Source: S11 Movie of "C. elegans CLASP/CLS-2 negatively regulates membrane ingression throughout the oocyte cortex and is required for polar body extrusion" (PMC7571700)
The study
The authors film live C. elegans oocytes during meiosis I, in controls and in worms lacking one of three proteins needed for spindle assembly (CLS-2, KLP-18 or MEI-1), to ask how spindle structure relates to the contractile ring and polar body extrusion.

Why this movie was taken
It is one of two control examples for comparison with the mutants. One control oocyte, cut out of the adult worm (ex utero), expresses NMY-2::GFP (non-muscle myosin II, green) and mCherry::H2B (histone, marking chromosomes, magenta). Spinning disk confocal z-stacks (1 µm spacing) were projected in 3D and rotated to look down on the region where the contractile ring forms. The left panel appears to be the overlay and the right panel green alone; neither is labelled. Stacks were taken every 10 s; 40 frames would cover about 6.5 min if none were dropped. Playback is 5 frames per second. No clock or scale bar is visible in the supplied frames.

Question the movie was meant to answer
How is NMY-2 distributed over time relative to the chromosomes during meiosis I in a control oocyte?

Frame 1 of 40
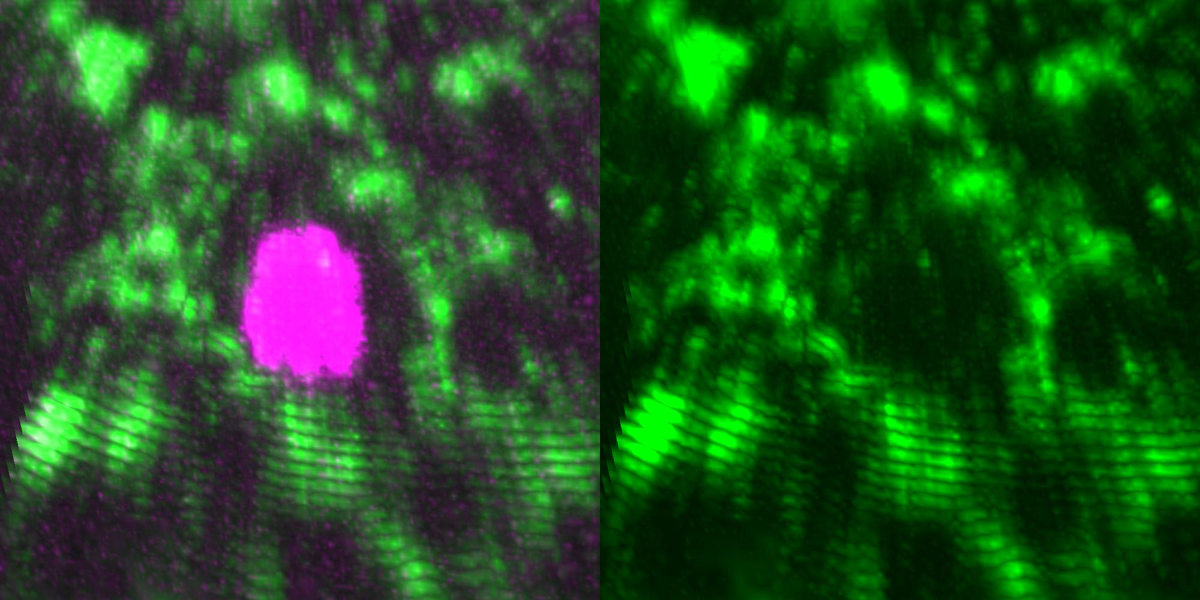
This oocyte is in meiosis I, preparing to discard half of its homologous chromosomes into a tiny polar body while keeping nearly all its cytoplasm. In C. elegans, a small spindle without centrosomes docks at the cortex, usually turns end-on and shortens, then separates the homologs. Around anaphase, RhoA signalling activates cortical actomyosin across the oocyte; over the spindle, a contractile ring assembles, and it must close between the two chromosome sets. NMY-2 is the motor that pulls on actin there, so NMY-2::GFP reports where contractile machinery gathers, and mCherry::H2B reports where the chromosomes are. This control sets the normal pattern against which loss of CLS-2, KLP-18 or MEI-1 can be judged.

Here the cortex already carries NMY-2, but in scattered patches and short strands rather than a continuous ring. The chromosomes form one compact mass, and the cortex over and immediately around it has little NMY-2, with patches loosely flanking this poor zone. That suggests that the spindle region is already distinct from the surrounding cortex, probably near anaphase onset. Looking down on the cortex could hide two stacked chromosome sets, so the stage is uncertain. The regular stripes across the myosin patches probably come from projecting 1 µm steps, not from sarcomere-like filaments.

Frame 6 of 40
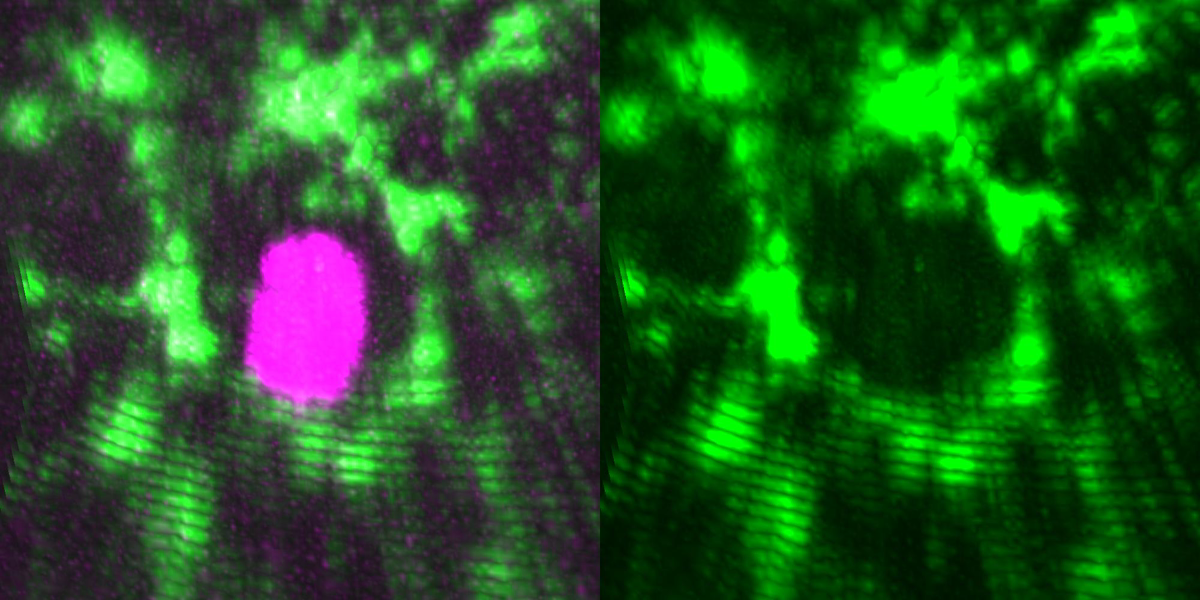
The oocyte is gathering its cortical myosin into fewer, denser clusters around the spindle site, roughing out a broken ring that has not begun to close. Beside the chromosomes, a loose NMY-2 meshwork condenses within about 20-30 s into one compact clump, while patches on other sides merge and brighten. This speed fits motors pulling actin and neighbouring filaments together, probably under RhoA activation, although new NMY-2 recruitment could also contribute.

The cortex around the chromosomes remains poor in NMY-2, and its boundary becomes clearer without moving consistently inward. The spindle probably suppresses local contractility; in earlier C. elegans work, contraction elsewhere was proposed to push this softer cortex outward, but this view cannot show such a bulge. The H2B-marked chromosomes remain one mass that lengthens slightly, perhaps through early anaphase separation or a tilt of the spindle. No two distinct sets are visible, so anaphase onset remains unconfirmed.

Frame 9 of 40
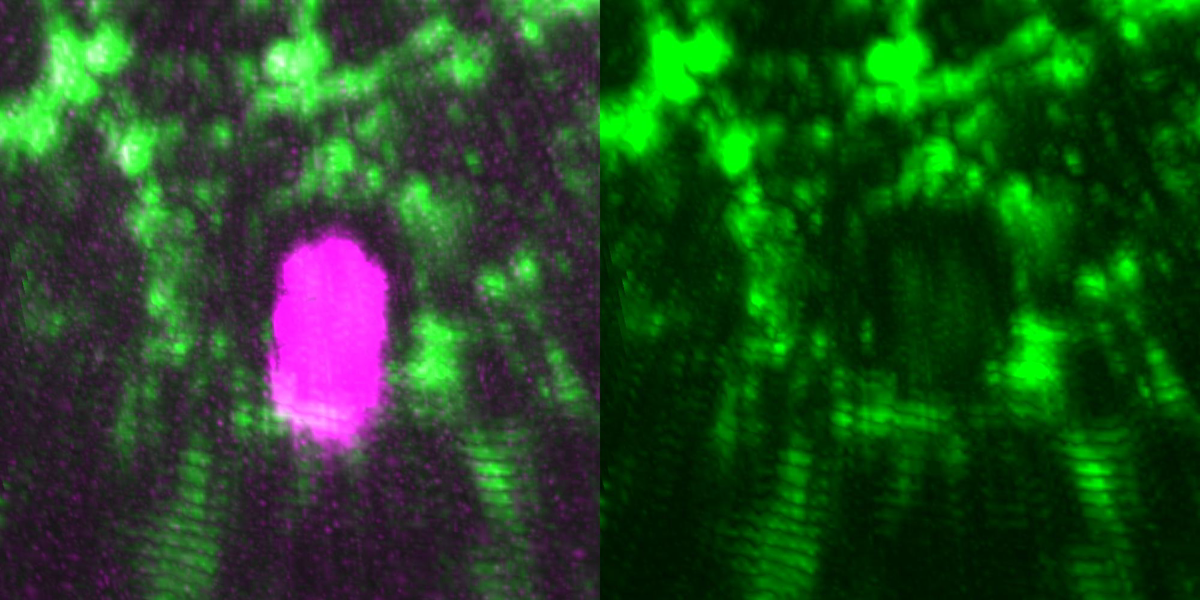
The oocyte is remodelling its cortical actomyosin rather than closing a ring. The compact NMY-2 clump beside the chromosomes stretches, breaks into beads and dims, mostly in the last 20 s, while a cluster on the opposite side brightens only briefly and is back near its starting level by the end. A large patch farther away shrinks to a small focus, with weaker puncta left nearer the chromosomes. This corrects my earlier picture of steady gathering into denser clusters: these foci are short-lived. Such turnover is typical of pulsed actomyosin; in the C. elegans zygote a RhoA oscillator drives pulses of myosin foci (PMC5354522), though RhoA is not visible here.

The NMY-2-poor zone persists, but its border remains discontinuous. At one end, a broad myosin region thins to a narrow band that now overlaps the chromosome signal; in projection, they may lie at different depths. The H2B mass lengthens by about a quarter and shifts toward the briefly brighter cluster. Homolog separation could explain the lengthening, but so could spindle tilt, and no gap between two sets is visible.

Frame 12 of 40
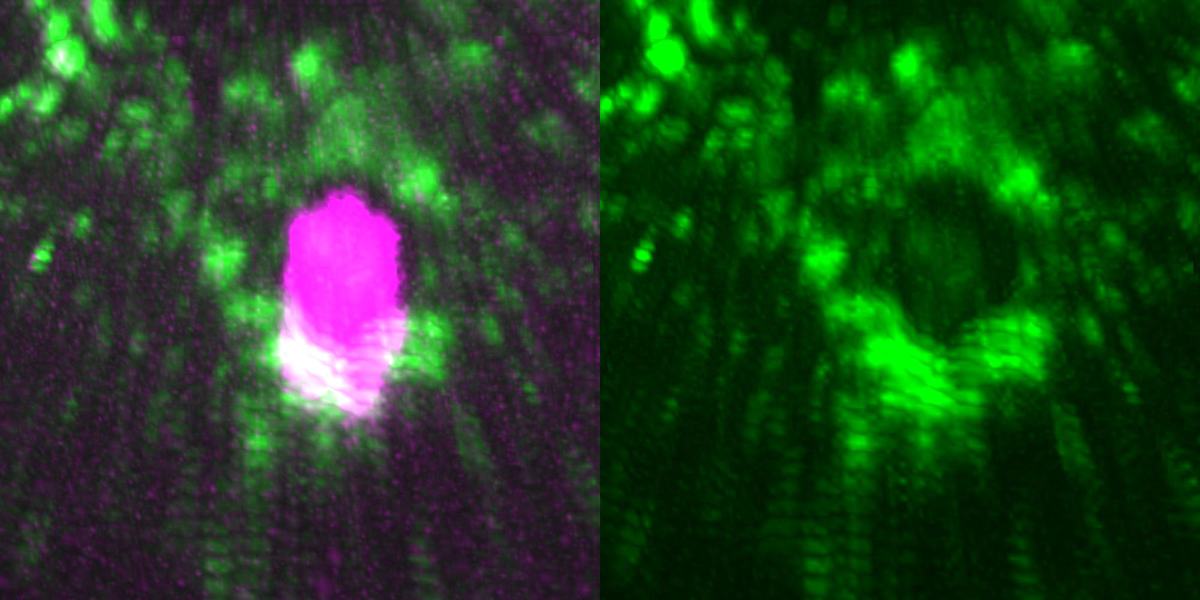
The oocyte is now assembling a recognisable contractile ring around the spindle site. Over about 30 s, scattered NMY-2 foci and strands farther out thin or fade, while myosin builds up along the border of the myosin-poor zone. The narrow band overlapping one end of the chromosomes brightens and thickens, fastest in the last 10 s, and nearly joins the neighbouring cluster. That band now looks like an early ring segment rather than a remnant of the dispersing patch. RhoA activity is probably becoming focused here, with new NMY-2 recruitment and cortical flow both possible contributors.

The ring is uneven, with beads and weak stretches elsewhere. The enclosed area becomes smaller and rounder, mainly because beads on one flank lie closer to the chromosomes; the opposite flank hardly moves. This could be early constriction or assembly on a tighter path. The H2B mass shifts with little change in length, so homolog separation remains unresolved, and the overlap does not show myosin on chromosomes.

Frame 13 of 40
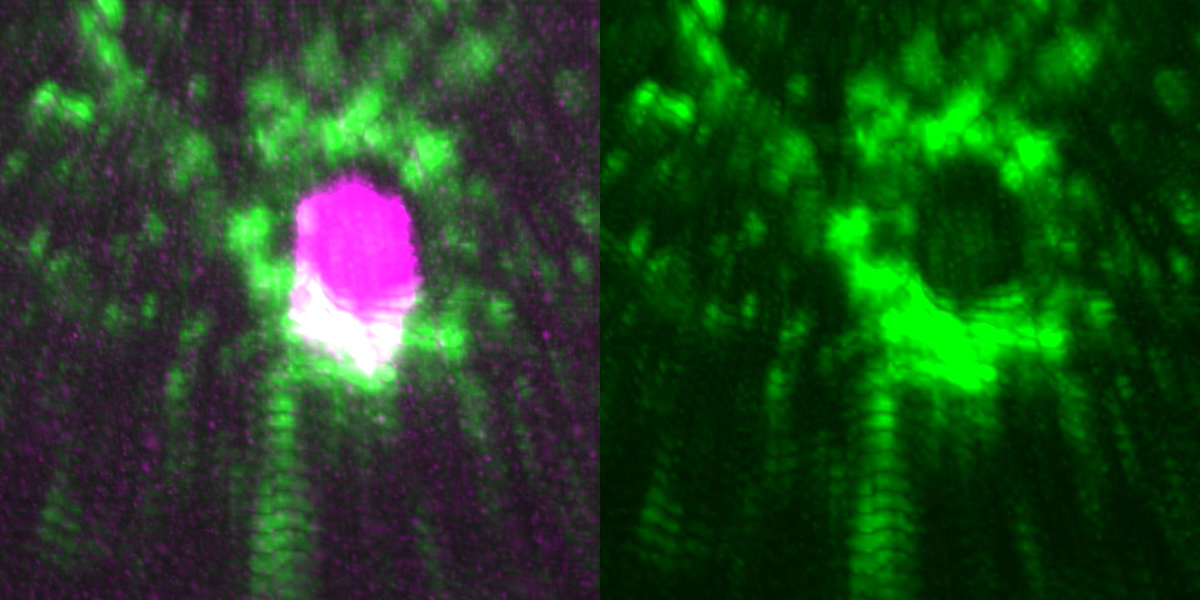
The oocyte is joining separate myosin patches into a longer, more continuous ring segment. In this single 10 s step, the NMY-2 band overlapping one end of the chromosomes brightens and fuses with the neighbouring cluster, and a bead on one flank links to it, forming an arc around roughly half of the myosin-poor zone. At the opposite end, a diffuse patch condenses into bright beads along the border. Such rapid gain suggests RhoA-driven recruitment along the rim, with motor-driven compaction probably helping. The other flank stays weak, so the ring is still open.

The enclosed zone narrows, mainly from the arc and its linked flank, while the far end does not move inward. Constriction may be starting unevenly, though drift or tilt could contribute. The H2B mass shortens by about 15%, making its earlier lengthening weaker evidence for homolog separation; a changing spindle tilt fits better, and no second chromosome set is visible.

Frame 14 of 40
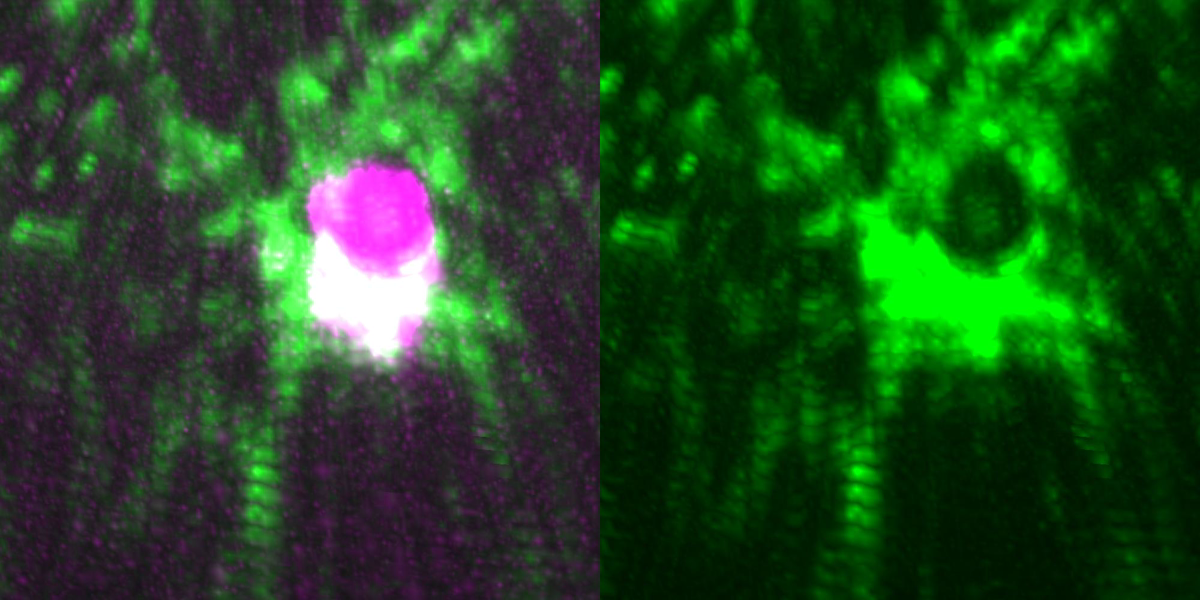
The oocyte now has myosin around most of the rim, and the ring is beginning to constrict. NMY-2 thickens along the strong arc and sends a thin, curved extension up the weak flank, while a fainter meshwork fills in on the opposite side. At the far end, the bright beads fade into this meshwork, so the ring remains lopsided, with a gap on the weak flank. Such a broad gain in 10 s probably reflects RhoA-driven recruitment as well as compaction, although the strongest signal is saturated and cannot be compared in amount.

The myosin-poor opening becomes rounder and loses at least half of its area, with both flanks drawing in. This strengthens the case for constriction, although a tilt could also narrow it. A rounded H2B lobe now fits inside the opening, while the rest of the mass overlaps the heavy arc. The lobe may be an outer chromosome set entering the ring, or simply the part not overlapped by myosin; no gap separates two sets.

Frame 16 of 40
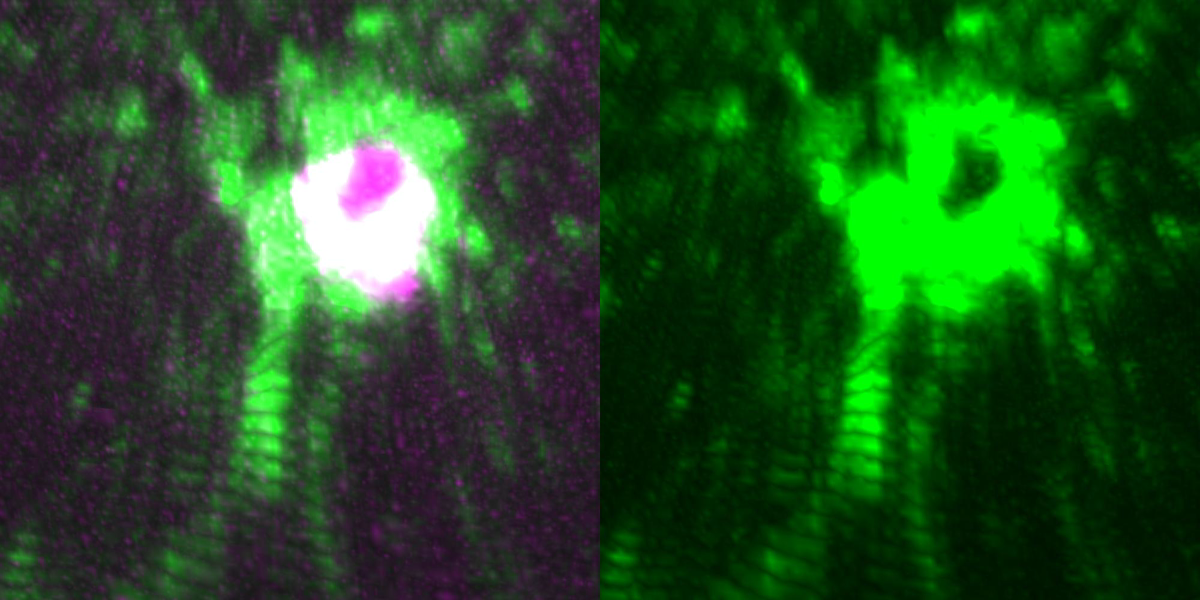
The oocyte has now closed its contractile ring into a continuous annulus, and myosin is filling in the opening. Over 20 s, NMY-2 builds up first as separate dense blocks on both flanks, then spreads across the far end and closes the remaining gap on the weak flank. Patches in the cortex beyond that end become sparser as the rim brightens, so cortical flow may supply the ring alongside RhoA-driven recruitment; the patches could also simply disassemble.

The myosin-poor opening shrinks to a quarter or less of its area and becomes slanted and irregular. The annulus's outer edge hardly draws in, so the opening narrows largely by inward thickening; true constriction may contribute, and saturation exaggerates the band's width.

The H2B mass becomes shorter and rounder, probably as the spindle's tilt changes. The part seen through the opening shrinks with it, so the lobe I described was probably just the area not overlapped by myosin. A second, small piece of H2B now shows past the rim's outer margin on the heavy-arc side. Two sets on either side of the ring, seen obliquely, would look like this, but so would one mass wider than the myosin band. In other control oocytes the ring forms early in anaphase B (PMC10569601), so the homologs have probably begun to separate, although this view does not resolve it.

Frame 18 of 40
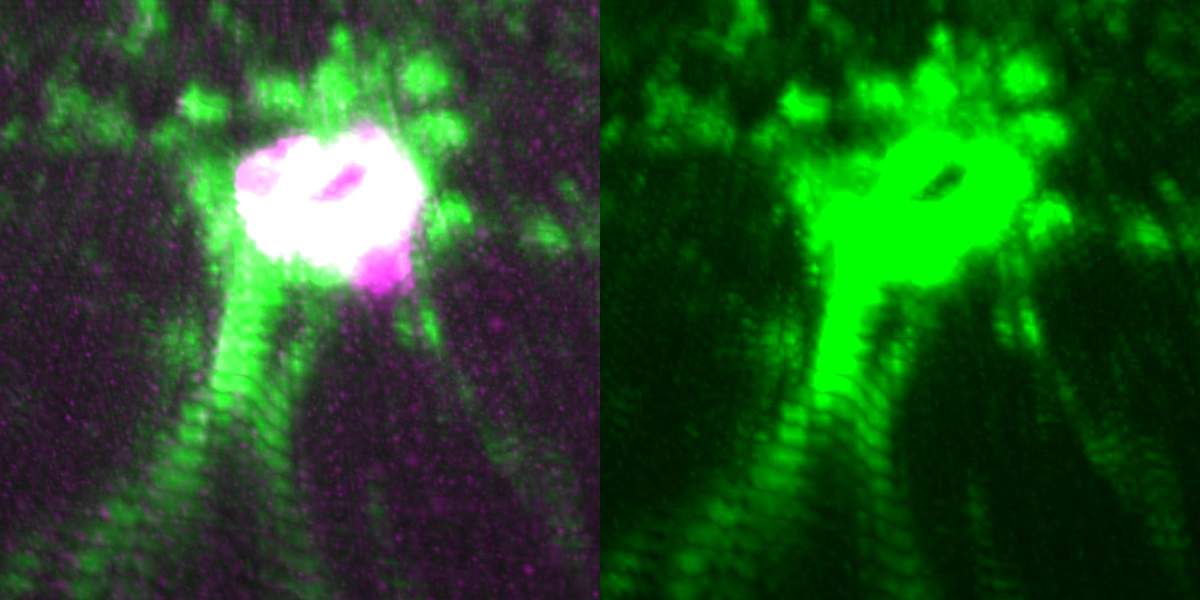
The oocyte is constricting its contractile ring: the NMY-2-free opening narrows over 20 s to a thin slanted slit, a quarter or less of its earlier area. Unlike in the previous interval, the annulus's outer edge now also draws in at the far end. Myosin there first builds up against the ring, then within 10 s resolves into separate clumps left outside it, so real shortening fits better than inward thickening alone. Saturation could still hide the last of the opening.

On the near side, a myosin band running into the ring thickens and brightens, joined by branches that form a fork. These strands probably mark cortex being pulled or folded toward the ring, although local RhoA-driven recruitment could also brighten them.

The H2B mass broadens by about a third: the piece already showing past the rim enlarges roughly threefold, and a new lobe begins to emerge on the opposite side. Separating homologs viewed obliquely could explain this, as could spindle rotation; no gap divides two sets. Slit closure is therefore not proof that the ring has passed between them.

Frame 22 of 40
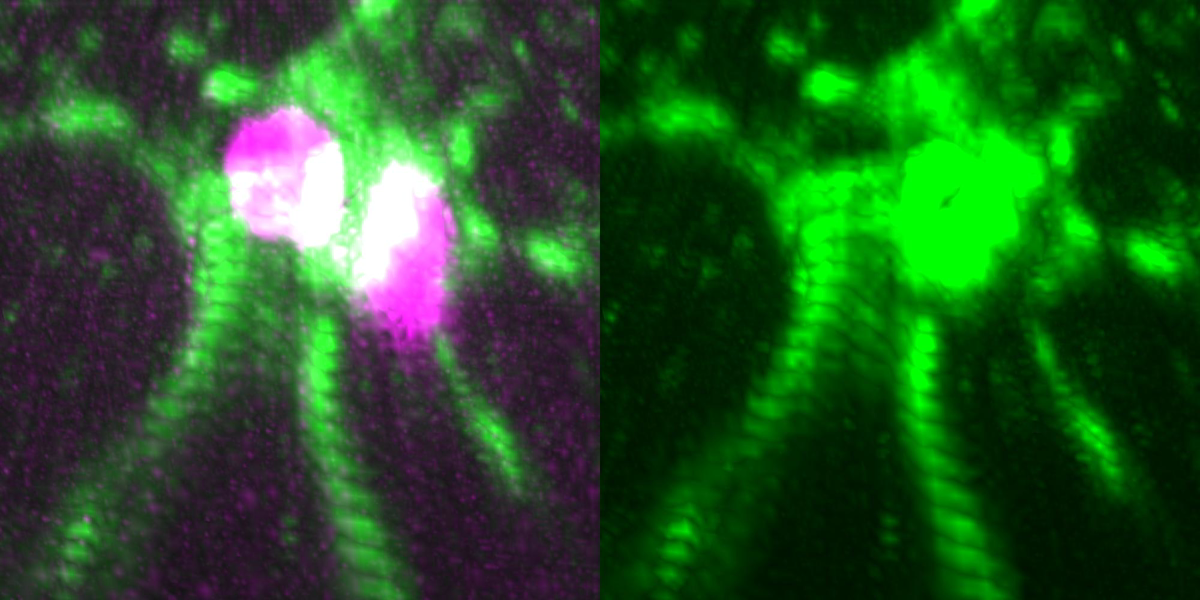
The oocyte's homologs now appear as two sets, with the constricting ring between them in this view. Over 40 s the H2B lobes move apart on opposite sides of the dense NMY-2, and in the last 10 s a gap free of strong H2B signal opens. The lobes I could not interpret at frame 18 were therefore probably these two sets. In other control oocytes the ring forms early in anaphase B (PMC10569601), so the homologs probably began separating earlier and a changing tilt helps reveal the gap. Which set is bound for the polar body is not clear.

The myosin opening shrinks to a barely visible notch, and the dense NMY-2 contracts into a compact mass spanning the gap. This fits a ring closing between the sets, but projection and saturation cannot show whether it has sealed or cut the cytoplasm.

The forked band dims and splits into two cables, while a third brightens beside the farther set. They probably mark cortical folds or tension lines pulled toward the ring.

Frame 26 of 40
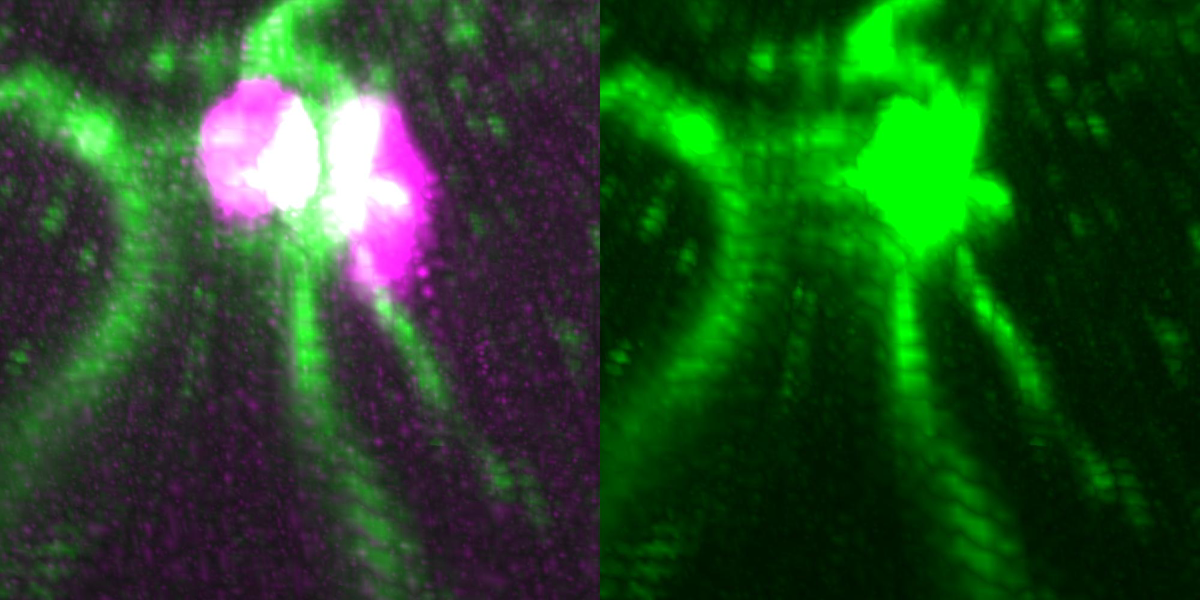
The oocyte holds its ring nearly closed for about 30 s, then the last visible opening disappears. NMY-2 leaves a small slit through most of the interval, and the slit is gone in the final 10 s as the mass turns angular. This fits late constriction slowing as the ring compacts around the material inside it, probably including the spindle midzone, but saturation or a tilt could hide a remaining hole, so sealing is not shown.

The two H2B sets overlap in the myosin-rich region, then reappear divided. The abrupt gap at frame 22 was therefore probably tilt revealing an earlier separation, not a burst of homolog movement. Now NMY-2 again spans the gap, supporting a ring between the sets.

Cortical patches beside the farther set largely disappear. The cable on that side now reaches almost to the ring, while the cable nearest the other set bows away and joins a neighbouring patch. These cables probably follow folds reshaped by cortical tension, although rotation contributes.

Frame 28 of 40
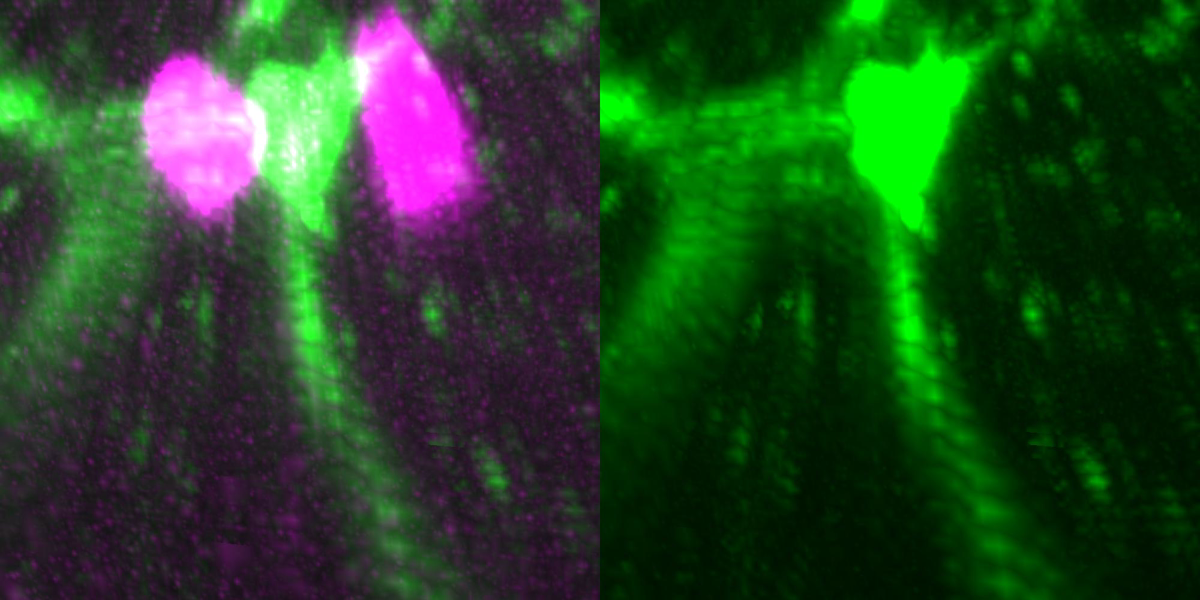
The oocyte now holds its homolog sets clearly apart, with the contractile ring's myosin compacted between them. Over 20 s the distance between the H2B sets grows by roughly two-thirds, in two similar steps. Anaphase spindle elongation, which other C. elegans work links to midzone microtubules, probably contributes, but the sets also change angle, so rotation may exaggerate it. NMY-2 loses its side lobe and most of its overlap with both sets, becoming a smoother wedge that still touches one set while largely clearing the farther one. This strengthens the case that the ring has closed down around the midzone, although a hidden opening or unsevered bridge cannot be excluded.

The cable beside the farther set breaks up within the first 10 s, leaving scattered puncta, while the central cable stays joined to the wedge's tip. On the other side, the bowed cable broadens and fades as a band toward the ring becomes clearer. Local disassembly or relaxing cortical folds could explain this, as could rotation.

